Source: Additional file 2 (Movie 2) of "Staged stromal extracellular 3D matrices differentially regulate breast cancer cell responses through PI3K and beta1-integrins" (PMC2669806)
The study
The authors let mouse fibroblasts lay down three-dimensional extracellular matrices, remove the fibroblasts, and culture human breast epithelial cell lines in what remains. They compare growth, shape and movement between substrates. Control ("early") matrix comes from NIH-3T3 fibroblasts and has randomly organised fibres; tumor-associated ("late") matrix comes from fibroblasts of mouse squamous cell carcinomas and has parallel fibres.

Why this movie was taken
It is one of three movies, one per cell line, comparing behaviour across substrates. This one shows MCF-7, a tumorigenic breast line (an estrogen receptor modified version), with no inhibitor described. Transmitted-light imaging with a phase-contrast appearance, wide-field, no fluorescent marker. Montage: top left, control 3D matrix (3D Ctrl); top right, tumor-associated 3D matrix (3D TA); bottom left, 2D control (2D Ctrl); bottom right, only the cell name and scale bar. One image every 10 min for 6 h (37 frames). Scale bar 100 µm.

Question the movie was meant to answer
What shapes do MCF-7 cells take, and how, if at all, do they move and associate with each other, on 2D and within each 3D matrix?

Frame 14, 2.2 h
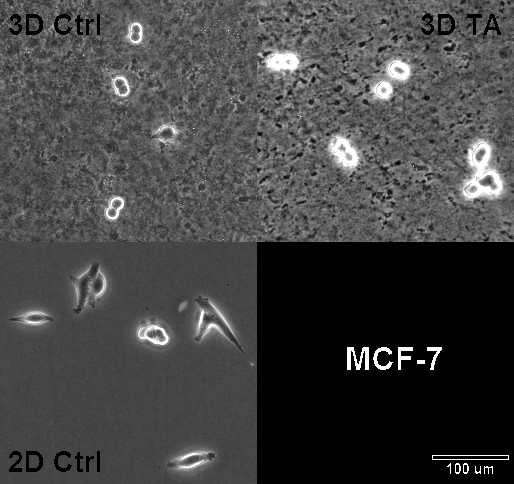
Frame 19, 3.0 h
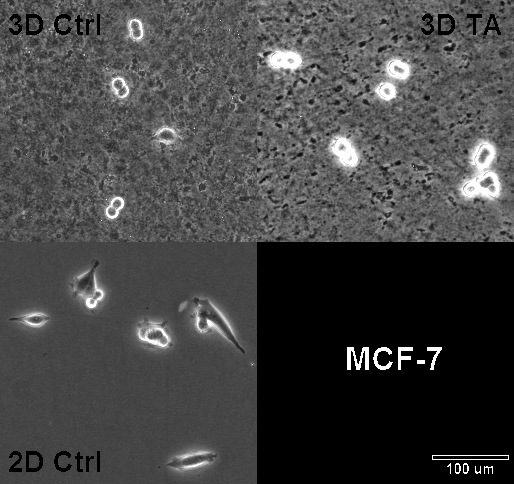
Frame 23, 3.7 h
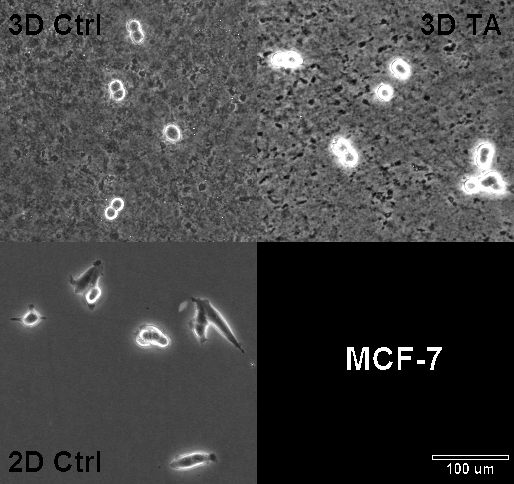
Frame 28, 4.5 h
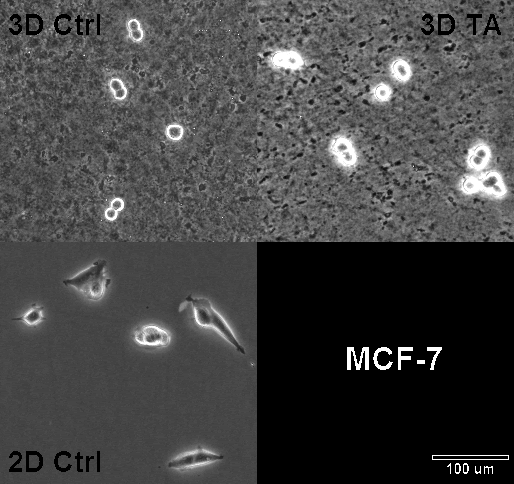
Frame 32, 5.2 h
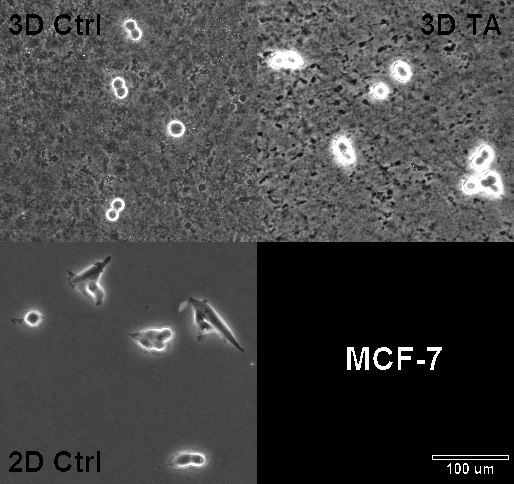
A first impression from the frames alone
A collapsing arm regains nearly the same foothold three times. The short arm extends from about 1.5 to 2.8 h, collapses by 3.0 h, re-extends by 3.3 to 3.7 h, collapses by 4.0 h, re-extends by about 5.2 to 5.7 h, and collapses again by 6.0 h. Each time its foot appears to land within roughly 10 µm of the earlier site, judged by eye, and the concave edge to the spindle re-forms. Random protrusion would be expected to land elsewhere at least once. The cell may therefore follow something left on the surface, such as retraction fibres, adhesion remnants or deposited matrix, or a fixed geometry may limit where the arm can go. In other cells, retraction fibres are known to guide re-spreading after mitosis. A comparable memory for repeated interphase contraction is my inference, and three returns of one arm are few.

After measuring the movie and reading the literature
A retracting cell arm regrows in similar directions
In one small group of breast cancer cells on a flat dish, an arm shrank and grew out again to roughly the same place three times, but three returns of one arm cannot tell whether it followed a trace on the dish or simply kept its direction.

The tests that would decide this case cannot be run here: there is no adhesion or matrix image, and only one unit with three extensions. What follows is therefore a description with a ranked guess.

In 1 of 5 units of the 2D MCF-7 panel, an arm reaches full length three times, at f13-18, f21-24 and f32-36, with negligible drift. Its mean landing points lie within 9.1 µm (8.3 µm with no adjustment by eye), and the first full-length feet within 2.9 µm. The first reader's 'nearly the same place' holds in that sense.

It does not hold for every contact. The planted foot wanders 8 to 14 µm, first touchdowns are up to 22 µm apart, and two directions are tried at f12. Stumps or toes persist in some collapsed frames, and the last collapse is partial when the movie ends. Two round bodies at f1 and a rounded body beside a thin process at f24 mean that the arm may not belong to a single cell.

Uniformly random direction is disfavoured (P=0.017 over the free sector) but much less so if the arm is limited to 70° (0.10) or 50° (0.19). This shows bias, not its cause.

Two new measurements went against my first reading. The upper-left corner moved about 9 µm, yet the foot agreed better in the dish frame (2.9 µm) than relative to that corner (9.9 µm). And the site is faintly darker in f25-28 than before the arm formed, by roughly one to two grey levels. The first is against the corner setting the landing point; the second is confounded by halo and toes. A thick leftover fibre is unlikely, since a visible tail nearby has contrast of -8 to -23. I lowered persistent direction to 55% and raised memory to 25%.

One measurement supports persistent direction: in S3, 1 MDA-MB-231 cell had far-reaching protrusions in 26 of 37 frames, all near two poles, without a neighbouring spindle. That is a different line and could also reflect a surface trace. S1 shows nothing comparable.

The paper says only that MCF-7 was not very motile on 2D; Figures 1, 3, 4 and 7 show no such cycles. Memory through retraction fibres after mitosis and through deposited footprints is established, as are protrusion-retraction cycles. What is new is one arm's position record. Many units, with paxillin or interference reflection imaging and fibronectin staining, would decide.

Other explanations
1. SURFACE MEMORY (adhesion remnants, deposited matrix, thin fibres), about 25%. FOR: first full-length feet within 2.9 µm; closer agreement in the dish frame than the corner frame; a faint darkening at the site in f25-28 (four-site means -1.6 to -2.9 grey levels) versus f1-9 (-0.4 to -2.0), per-frame averages -1.4 to -3.4 versus -0.5 to -1.9. This is small, not tested for significance, and body halo and nearby toes confound it. AGAINST: wander up to 14 µm; early touchdowns up to 22 µm apart; a permutation of frames gives P=0.055 for the episodes differing in position (weak, frames not independent); no thick residue, whereas the left spindle's visible tail has contrast -8 to -23. Protein or thin fibres would not be seen.
2. TWO CELLS TAKING TURNS or respreading of a just-divided pair, about 12%; may coexist. FOR: two round bodies at f1, later two dark bodies, f24. AGAINST: no marker or boundary; division would precede the movie.
3. CHANCE RETURN, about 8%: P=0.017 over the free sector, in one unit selected by eye.
4. DRIFT OR REPEATED FRAMES: excluded.

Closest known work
Nearest: PMC7614879 (opened by keyword): retraction fibres give mitotic MCF10A cells a memory of interphase shape and daughters respread into the mother's footprint. Same: return to an earlier outline. Differs: mitosis, many cells, fibres imaged. 
PMC8257581 (opened by keyword): MDCK cells deposit fibronectin and laminin footprints that attract them back. Same: surface memory. Differs: whole-cell paths on micropatterns.
PMC10165398 (opened by keyword): HeLa interphase rounding after enzyme treatment leaves retraction fibres but adhesions slip, unlike mitosis. Differs: imposed detachment.
PMC10724141 and PMC8942371 (opened by keyword): local protrusion-retraction cycles coupled to Rac and Rho. Differs: passages read do not measure landing precision.
PMC7153896 (opening only): quasi-periodic pole-to-pole motion on microlanes.
Left as new: only the position record of one MCF-7 arm over three extensions; no new mechanism.

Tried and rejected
Halo-outline tip tracking was not trusted; replaced by a dark-spot detector with eye check. Four points (f14, f16, f17, f34) were adjusted by eye for; unadjusted values are in a check. Bottom-spindle tip tracking failed, so other MCF-7 units have no measured landing control. By eye, the upper-left unit's lower foot lands in different places (f14 and f26-27), but this may be different cells. A claim that nothing visible remains was withdrawn: slight darkening is present and confounded. A claim that the upper-left corner fixes the landing point was not supported. Cannot be run: adhesion or matrix imaging, many-unit landing statistics. Searches gave no direct match among titles and openings, which does not prove absence.

